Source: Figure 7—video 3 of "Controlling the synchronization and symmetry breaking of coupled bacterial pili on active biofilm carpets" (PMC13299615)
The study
The authors grow Pseudomonas nitroreducens biofilms on nematode growth media agar plates, film their surfaces by time-lapse microscopy, and test how moisture, age and temperature affect what the surface does. They are interested in the collective activity of the bacteria and their pili.

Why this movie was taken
It belongs to the temperature-control experiments. Metal pipes embedded in the agar carry temperature-controlled water and set up a gradient of about 10 °C/cm between a warm (31 °C) and a cool (21 °C) side; the temperatures of the two sides can then be swapped. The strain is presumably unmodified P. nitroreducens. Single greyscale panel, no fluorescent marker; the paper's imaging is sensitive to surface relief (oblique or polarized illumination, which one is not stated here), so slopes look bright or dark. The printed clock, read as h:min:s, runs from 00:00:00 to 02:19:48 over 420 frames, about 20 s apart. No scale bar; the related figure panels are 1 mm wide. Which side is warm, and when the gradient is changed, is not marked.

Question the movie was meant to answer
Does the biofilm surface show any organised change over time, and does its pattern or direction depend on the temperature gradient?

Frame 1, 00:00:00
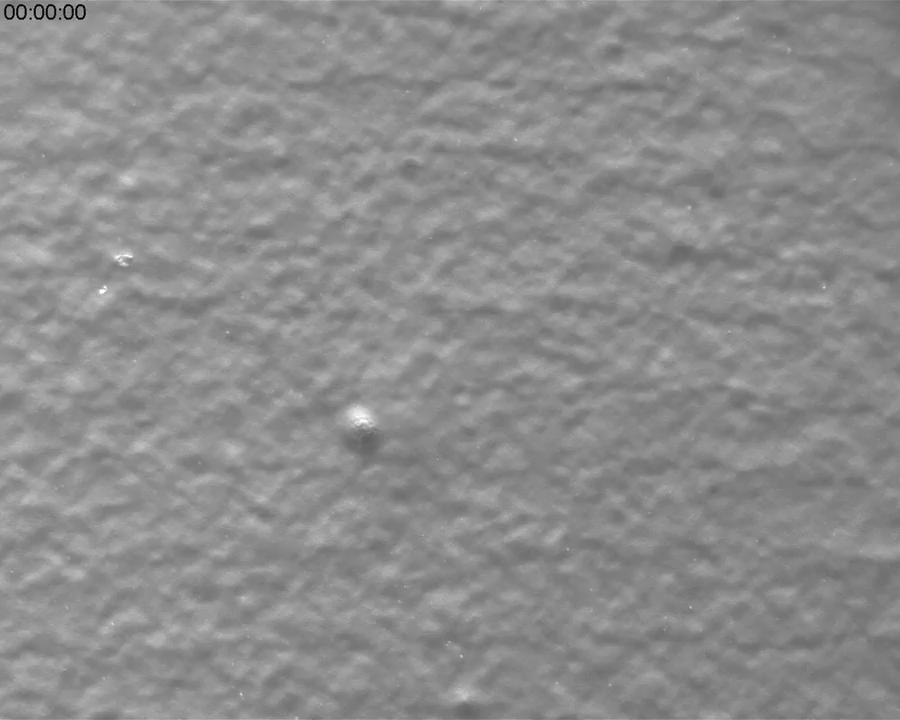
The biofilm is a dense community of rod-shaped *P. nitroreducens* growing at the agar-air interface, with cells packed in a wet matrix they secrete and fed by water and nutrients from below. In the related *P. aeruginosa*, type IV pili extend, attach and retract, and can pull with forces in the 100 pN range (PMC5385500). If many cells pull in step, or push liquid through the matrix, the surface should rise and fall visibly over many cell lengths; whether that happens here is what the movie tests. Temperature is a sensible control because it changes motor speed, metabolism, matrix viscosity and evaporation, so a warm-to-cool gradient could set the pace or direction of any collective activity.

At the start, the biofilm carries a shallow relief of close-packed bumps and hollows, among which no wavefront or spiral stands out by eye, although a few dark furrows run roughly parallel. Individual cells are not resolved, so each bump probably reflects many cells. Their common elongation may come from directional lighting, from parallel furrows, or both. One taller dome, lit on one flank and shaded on the other, is probably a local mound or an embedded particle, and can serve as a landmark. A single frame cannot show whether this relief is static or a snapshot of motion, nor which side is warm.

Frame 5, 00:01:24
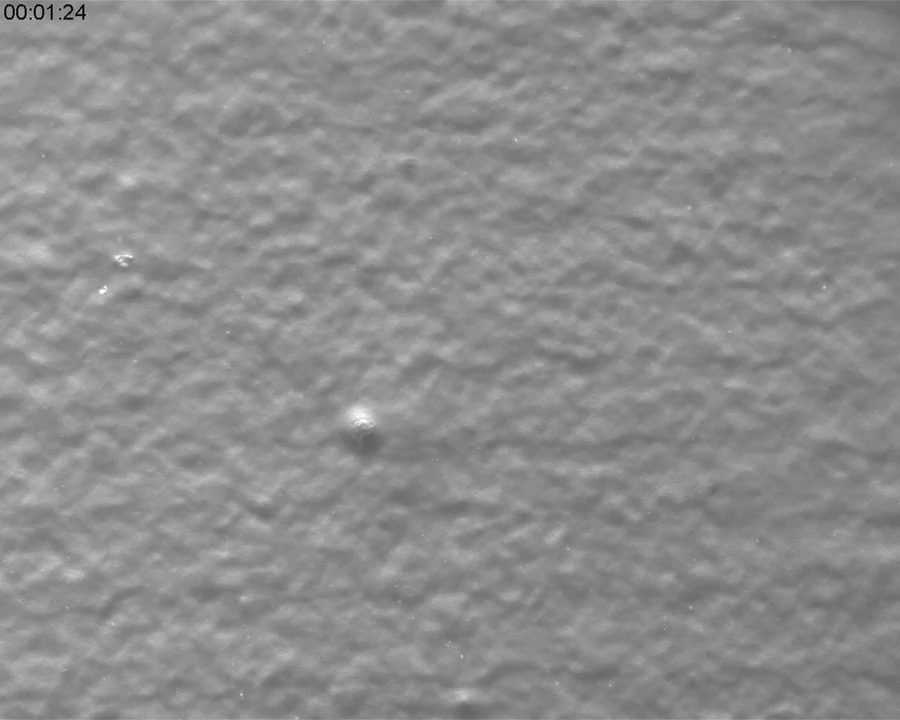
The biofilm surface is carrying travelling waves. Long shallow furrows, running almost straight across the field, all move toward the dome's shaded side at about 0.4 µm/s, if the field is 1 mm wide, and so shift roughly 35 µm in these 84 seconds. The dome, embedded specks and finer ridges stay in place, so the cell layer does not slide; a deformation passes through it. This rules out stage drift and leaves neighbouring groups of cells rising and sinking in turn.

The furrow that now lies beside the dome, where the earlier relief was broken up, is one of these fronts arriving from the lit side. The fronts are parallel and extend across most of the field, so cells hundreds of micrometres apart along a front must be in nearly the same phase.

Growth is far too slow to do this. Collective pilus retraction, or cell-driven flow of matrix liquid, would fit the timescale, and the movie cannot separate them. The fronts all share one direction, which an imposed gradient could set, but the warm side is unmarked.

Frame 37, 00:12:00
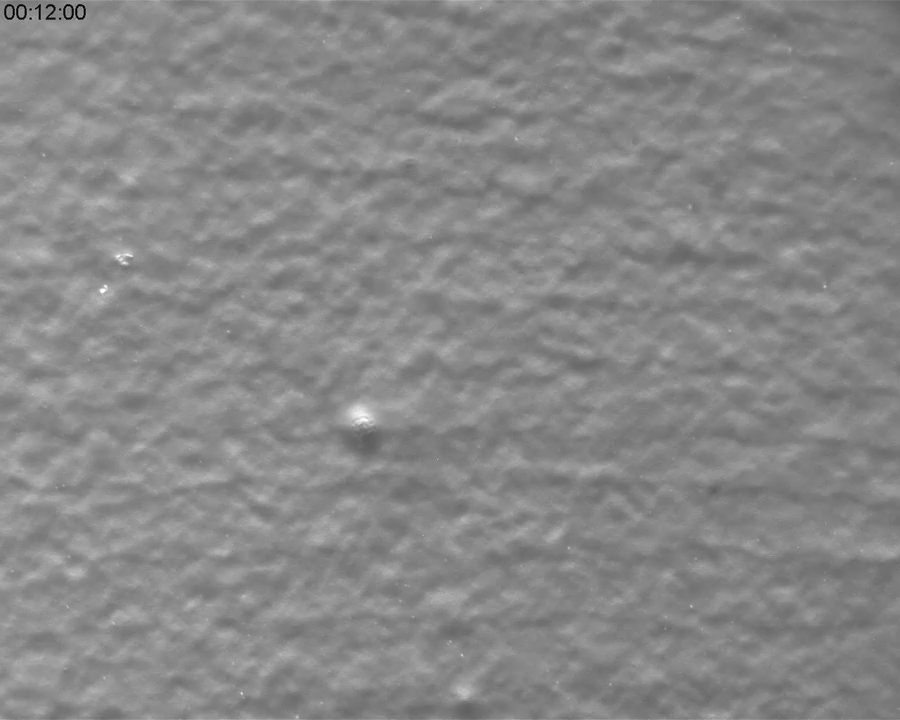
The biofilm keeps running a regular train of waves from the dome's lit side toward its shaded side, and then stops. The furrows that come and go beside the dome are successive fronts, travelling at about 0.4 µm/s, if the field is 1 mm wide. Cells near the lit-side edge cycle about every 2.0 min, those near the shaded-side edge about every 3.2 min, with a smooth change between. The waves therefore run from the faster cells to the slower ones, as waves do along the gut, whose pacemaker rate falls in the direction of travel (PMC4740389). The faster side also gains on the slower one, and the fronts crowd from about 80-95 µm apart to 67-80 µm. A cross-field difference in pace, which a temperature or moisture gradient could impose, probably sets the direction.

Through 11:24 the train is steady. Between 11:48 and 12:00 the furrows stop advancing across the whole field at once. An arrest this fast and widespread is unlikely to spread from cell to cell; probably something in the surroundings changed, perhaps the temperatures, though no swap is marked.

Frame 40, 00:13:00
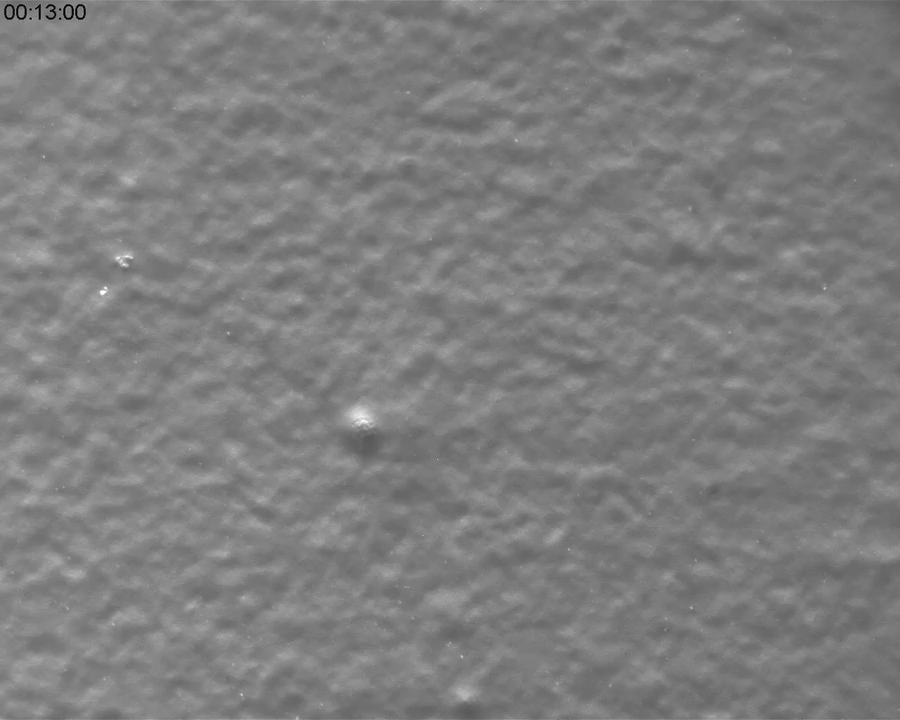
The biofilm's waves have halted, and the surface is relaxing. The last furrows no longer move; they stay where they stopped and flatten, losing about half their relief within a minute, while the small ridges, hollows and dome around them keep their shapes. The whole field also dims, by nearly a tenth by about 13 min, and the dimming begins with the arrest. Dimming alone could not stop moving fronts, so both may follow one change in the surroundings, such as a temperature step or condensation on the surface.

The furrows fade in place instead of travelling away, because no displaced crest replaces them. Cells caught partway through their cycle probably stop pulling, and the displaced cells and matrix liquid then settle back. Relaxation within about a minute shows that the relief needs continuing activity and that little material is permanently rearranged.

Every part of the field is affected together, on the previously faster and slower sides alike. That fits an outside cause better than exhaustion of the cells, but the swap time is not marked, so the link to temperature remains a guess.

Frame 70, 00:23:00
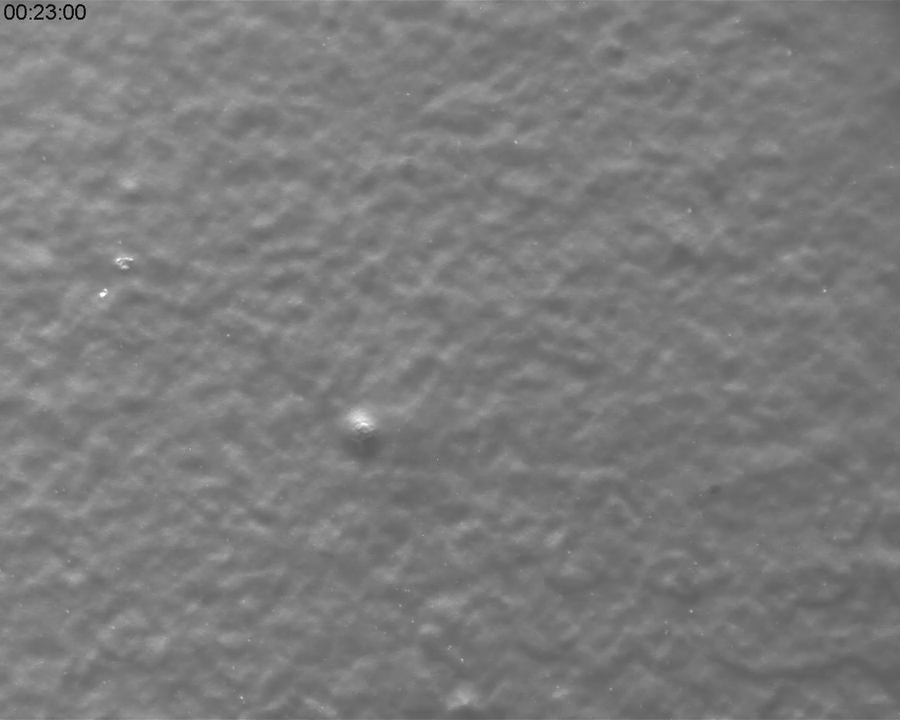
The biofilm wakes again from the opposite side, so its wave direction is now reversed. After about 3 min of quiet, cells at the shaded-side edge fire first, from about 15 min, and activity sweeps past the dome to reach the lit-side edge by about 19:36; the field is quiet at 21:24. If the field is 1 mm wide, this wave covers its 0.7 mm in about 4 min, near 3 µm/s, several times faster than the earlier train. The dome is not its source.

The wave advances patchily. Parallel stripes about as far apart as the halted furrows fire early and widen both ways until they merge. Their positions match the halted pattern, so patches seem to have kept the phase at which they stopped, and those closest to firing go first. This suggests that arrest paused an internal cycle without erasing it.

So rapid and scattered a sweep may owe more to neighbouring patches being ready at slightly different times than to each triggering the next. By 23:00 the next wave is starting at the shaded-side edge, about 8 min after the last. A swap of warm and cool sides would explain arrest followed by reversal, but none is marked.

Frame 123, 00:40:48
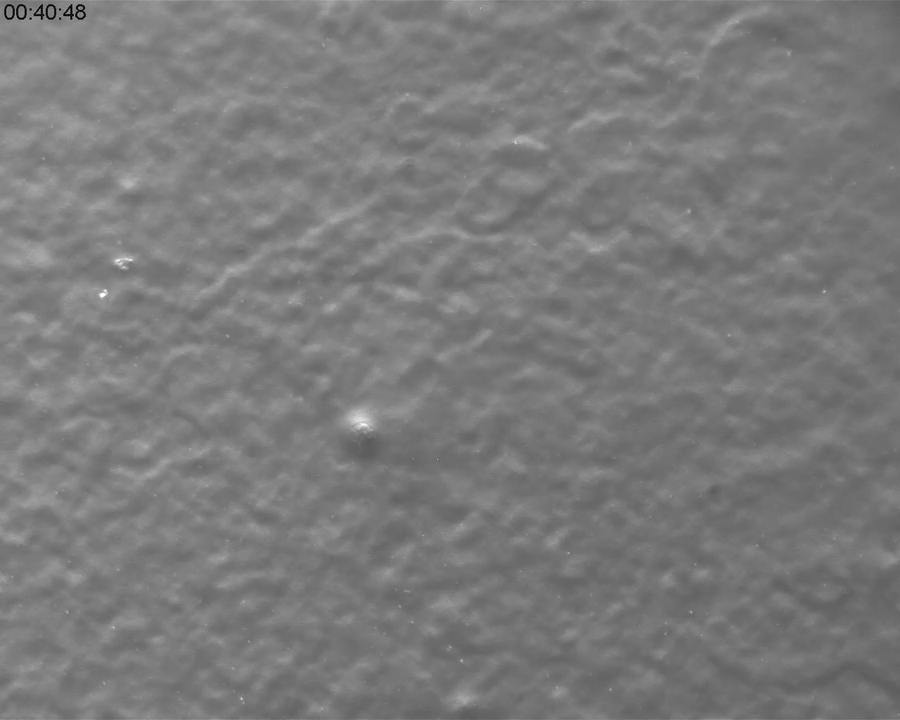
The biofilm is now producing a slow rhythm of waves, all running from the shaded side toward the lit side, opposite to the first 12 min. Bands cross at about 24-28, 31-36 and 38-43 min, each surrounding the dome partway, at roughly 3 µm/s if the field is 1 mm wide. Cells near the lit edge fire about every 7.5 min and those near the shaded edge about every 6.3 min, so the side that was slow before the arrest is now the faster one. The waves again start where cells cycle faster, which suggests that the difference in pace across the field has reversed along with the direction.

The stripes inherited from the arrest are weaker in the second wave and gone by the third, so neighbours are pulling one another into step. Small patches ahead of each front still fire early and spread as rings until the front absorbs them, giving it its broken, slanted outline.

Most of the field returns to its resting texture between passages, but the shaded-side edge does not: short curved waves now keep firing there. One cup-shaped wave with curled ends recurs well to the side of the dome. Such persistent curls can arise where a front breaks and its ends turn inward.

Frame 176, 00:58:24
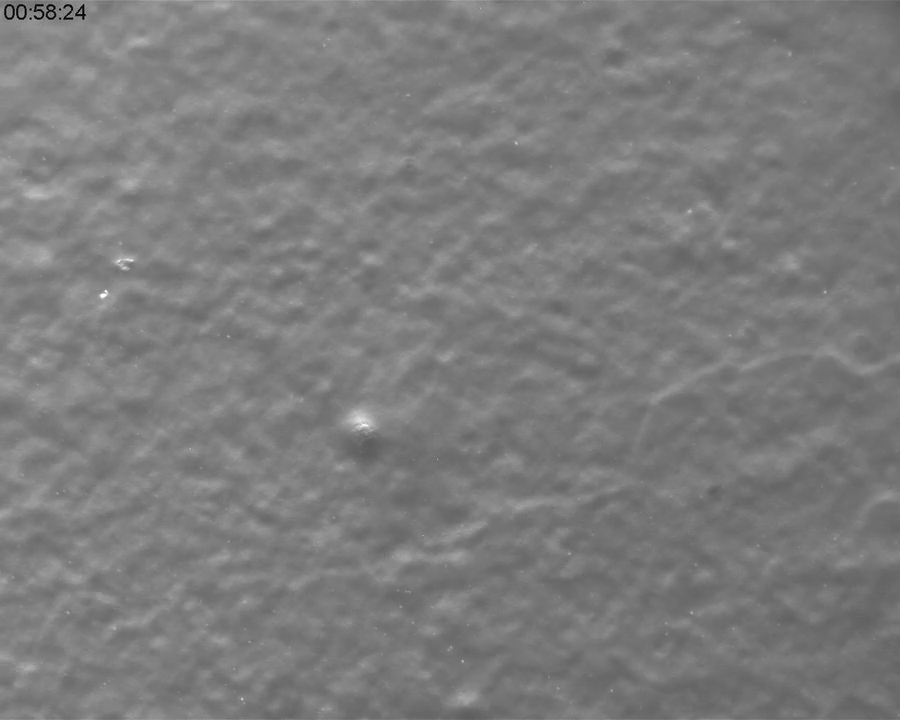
The biofilm keeps its rhythm, with waves still running from the shaded side toward the lit side. A band surrounds the dome at 46:48 and is well past it by 49:24; the next is just short of the dome at 52:24, and at 58:24 another lies almost where that one did six minutes earlier. Cells at the shaded edge now cycle about every 5.7 min and those at the lit edge about every 7, so the shaded side keeps gaining phase. Each wave therefore takes longer to cross, 7-9 min where it once took about 4, and average speed falls toward 1.5-2 µm/s if the field is 1 mm wide. Two fronts in view at once are the visible result.

The cup-shaped wave beside the dome, about 0.45 mm along the fronts, is now part of a pair of curls that turn opposite ways. Around 49:48 and again near 56 min its ends meet in a heart shape, and the outer rim joins the advancing front. Such a pair can re-excite itself each cycle, so it can act as a local source.

Heat spreads across a millimetre of agar in seconds, so fluctuating heating is an unlikely pacemaker. The swapped difference in pace still fits a swapped gradient, though none is marked.

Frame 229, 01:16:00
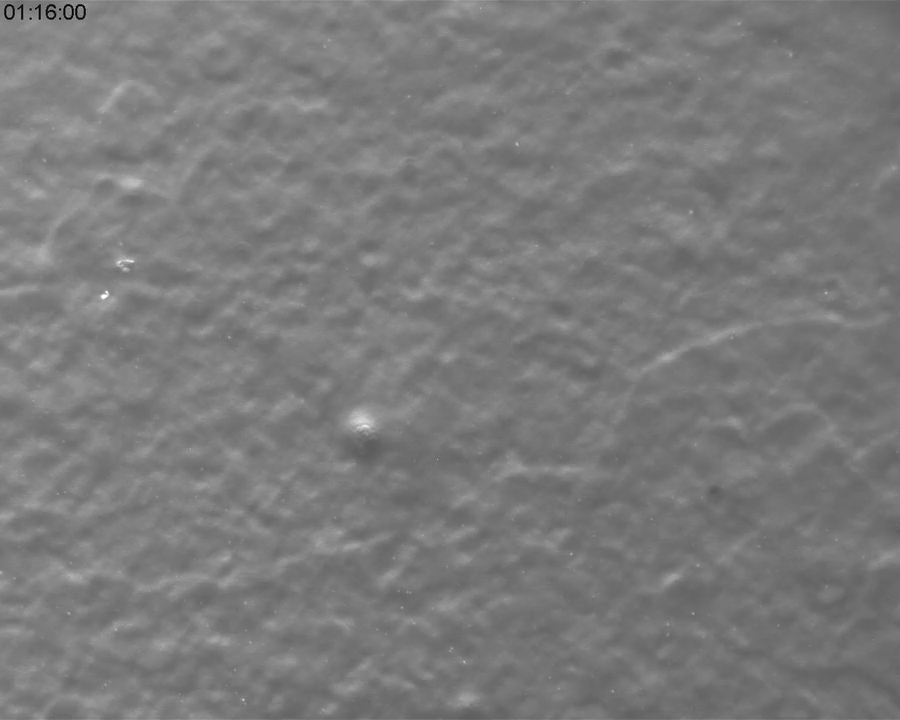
The biofilm keeps cycling every 5-6.5 min, faster toward the shaded edge, and its fronts now overlap in the field. The same long, stepped front returns at 01:04:24, 01:10:00 and 01:16:00, one cycle apart each time, still moving toward the dome's lit side.

The waves now behave differently across the field. Near the shaded side, fronts are continuous, about 180-200 µm apart, and creep at about 0.5 µm/s, if the field is 1 mm wide. Past the dome they race at over 1 µm/s and break into scattered patches that fire almost together. The shaded side's extra cycles pile up as closely spaced waves, and this crowded region is growing into the field.

The extra short crests beyond the bend come from the pair of oppositely turning spirals. Each cycle a small cup opens, its two ends curl inward and meet as a heart, and a new cup appears inside as the rim leaves as an arc. This replay is visible through 01:01-01:13. The long front bends where it passes this pair, so the bend probably recurs because the spiral source stays put. Such sources need no outside timing, only a broken wave that keeps re-entering tissue that has recovered.

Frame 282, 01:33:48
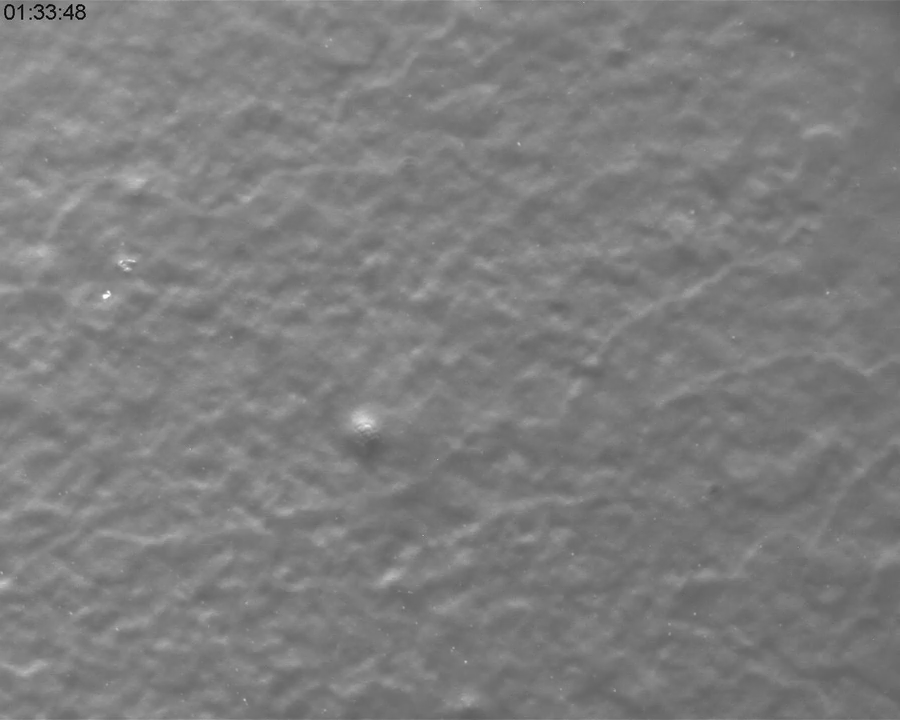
The biofilm packs its waves closer together while they still run toward the dome's lit side. Near the shaded side and around the spiral pair, successive fronts lie about 110-120 µm apart, if the field is 1 mm wide, and creep at 0.3-0.4 µm/s. Cells there cycle about every 5 min and those near the lit edge about every 6 min, so each cycle still adds to the phase difference across the field and crowds the fronts further. Slow fronts here are thus partly the product of unequal pace, not only of weaker signalling between cells.

The spiral pair stays beside the dome and sheds a new arc each cycle, and short curled waves fill the shaded-side edge. Past the dome, a rough band of scattered patches fires nearly together in each cycle, then joins into a front toward the lit side.

From about 01:30 the cells quicken, with cycles shortening toward 4 min by the end of this interval. The field brightens again at the same time, reversing part of the dimming that came with the arrest, so a second change in temperature or surface moisture may be responsible; neither is marked. The dome and specks stay put, so the cell layer is not sliding.

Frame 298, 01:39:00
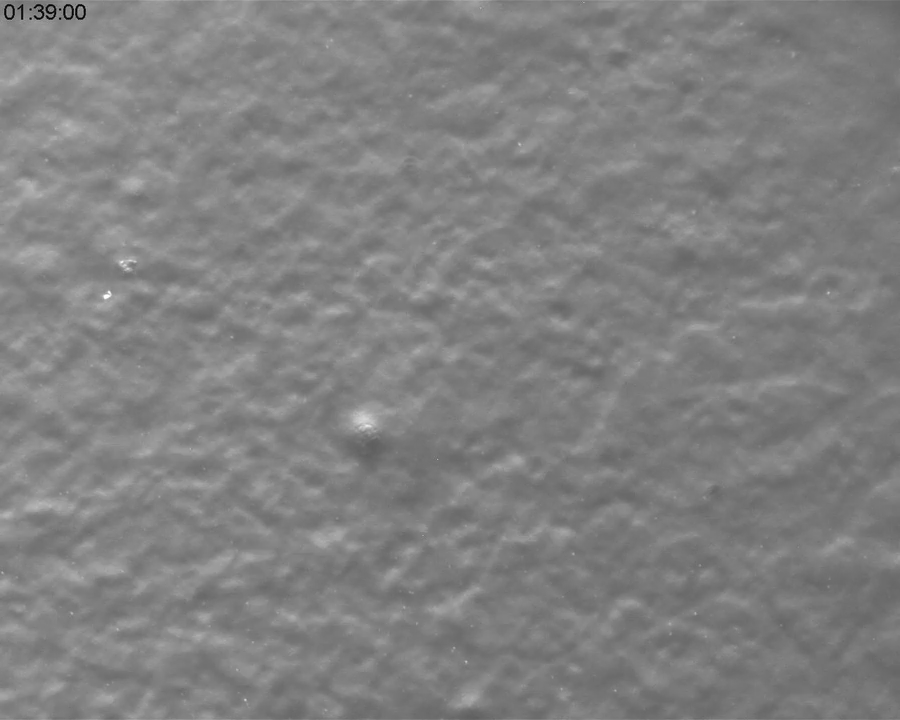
The biofilm now repeats one cycle about every 3.6 min, and its fronts still run toward the dome's lit side. The arcs at 01:37:24 nearly reproduce those at 01:33:48, and 01:39:00 repeats 01:35:24, bends included. Every patch from edge to edge has quickened from the 5-6 min of a quarter of an hour ago, and the difference in pace across the field has shrunk. The cells therefore recover sooner everywhere, as warming or a wetter surface might allow, and the field has continued to brighten over the same minutes.

With fronts 100-115 µm apart near the shaded side, if the field is 1 mm wide, they travel at about 0.5 µm/s, a little faster than before. Past the dome, patches fire almost in unison, so the front there appears to sweep at about 2 µm/s; such a front reflects small timing differences more than a signal passed along.

Such close repetition means that patches deform in nearly the same order each cycle, with the spiral pair keeping its place and shedding arcs. Since a pilus retracting at about 0.7 µm/s (PMC5385500) finishes a stroke of a few micrometres in seconds, a slower recovery of cells, tension or matrix liquid probably sets the minutes-long period.

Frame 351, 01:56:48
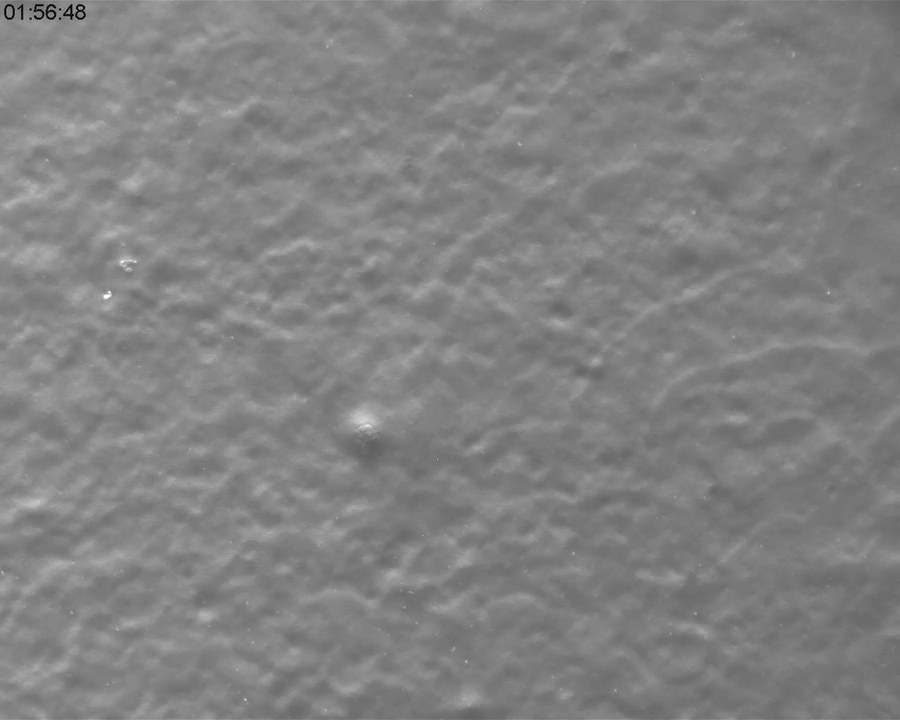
The biofilm settles at about one cycle every 3.4-3.5 min, nearly the same from edge to edge, with its waves still running toward the lit side. The arcs beside the dome that reappear almost in place are successive fronts, not stalled ridges: each moves on continuously and takes the place of the one ahead. Their spacing is about 110-135 µm and their speed 0.5-0.7 µm/s, if the field is 1 mm wide.

Two kinds of local source now shape the pattern. The spiral pair still opens a cup, closes it as a heart and sheds an arc every cycle. On the lit side, the patch around the bright embedded specks fires before its neighbours and sends out a ring each cycle, as at 01:40:24 and 01:54:24. A fixed particle or a local difference in wetness could make cells there recover sooner, giving a small pacemaker. The dome shows no such role.

Along the shaded edge, short curled waves collide and vanish where they meet, as expected if cells that have just deformed cannot do so again at once. The band past the dome still fires as scattered patches almost together. No reversal occurs in this interval.

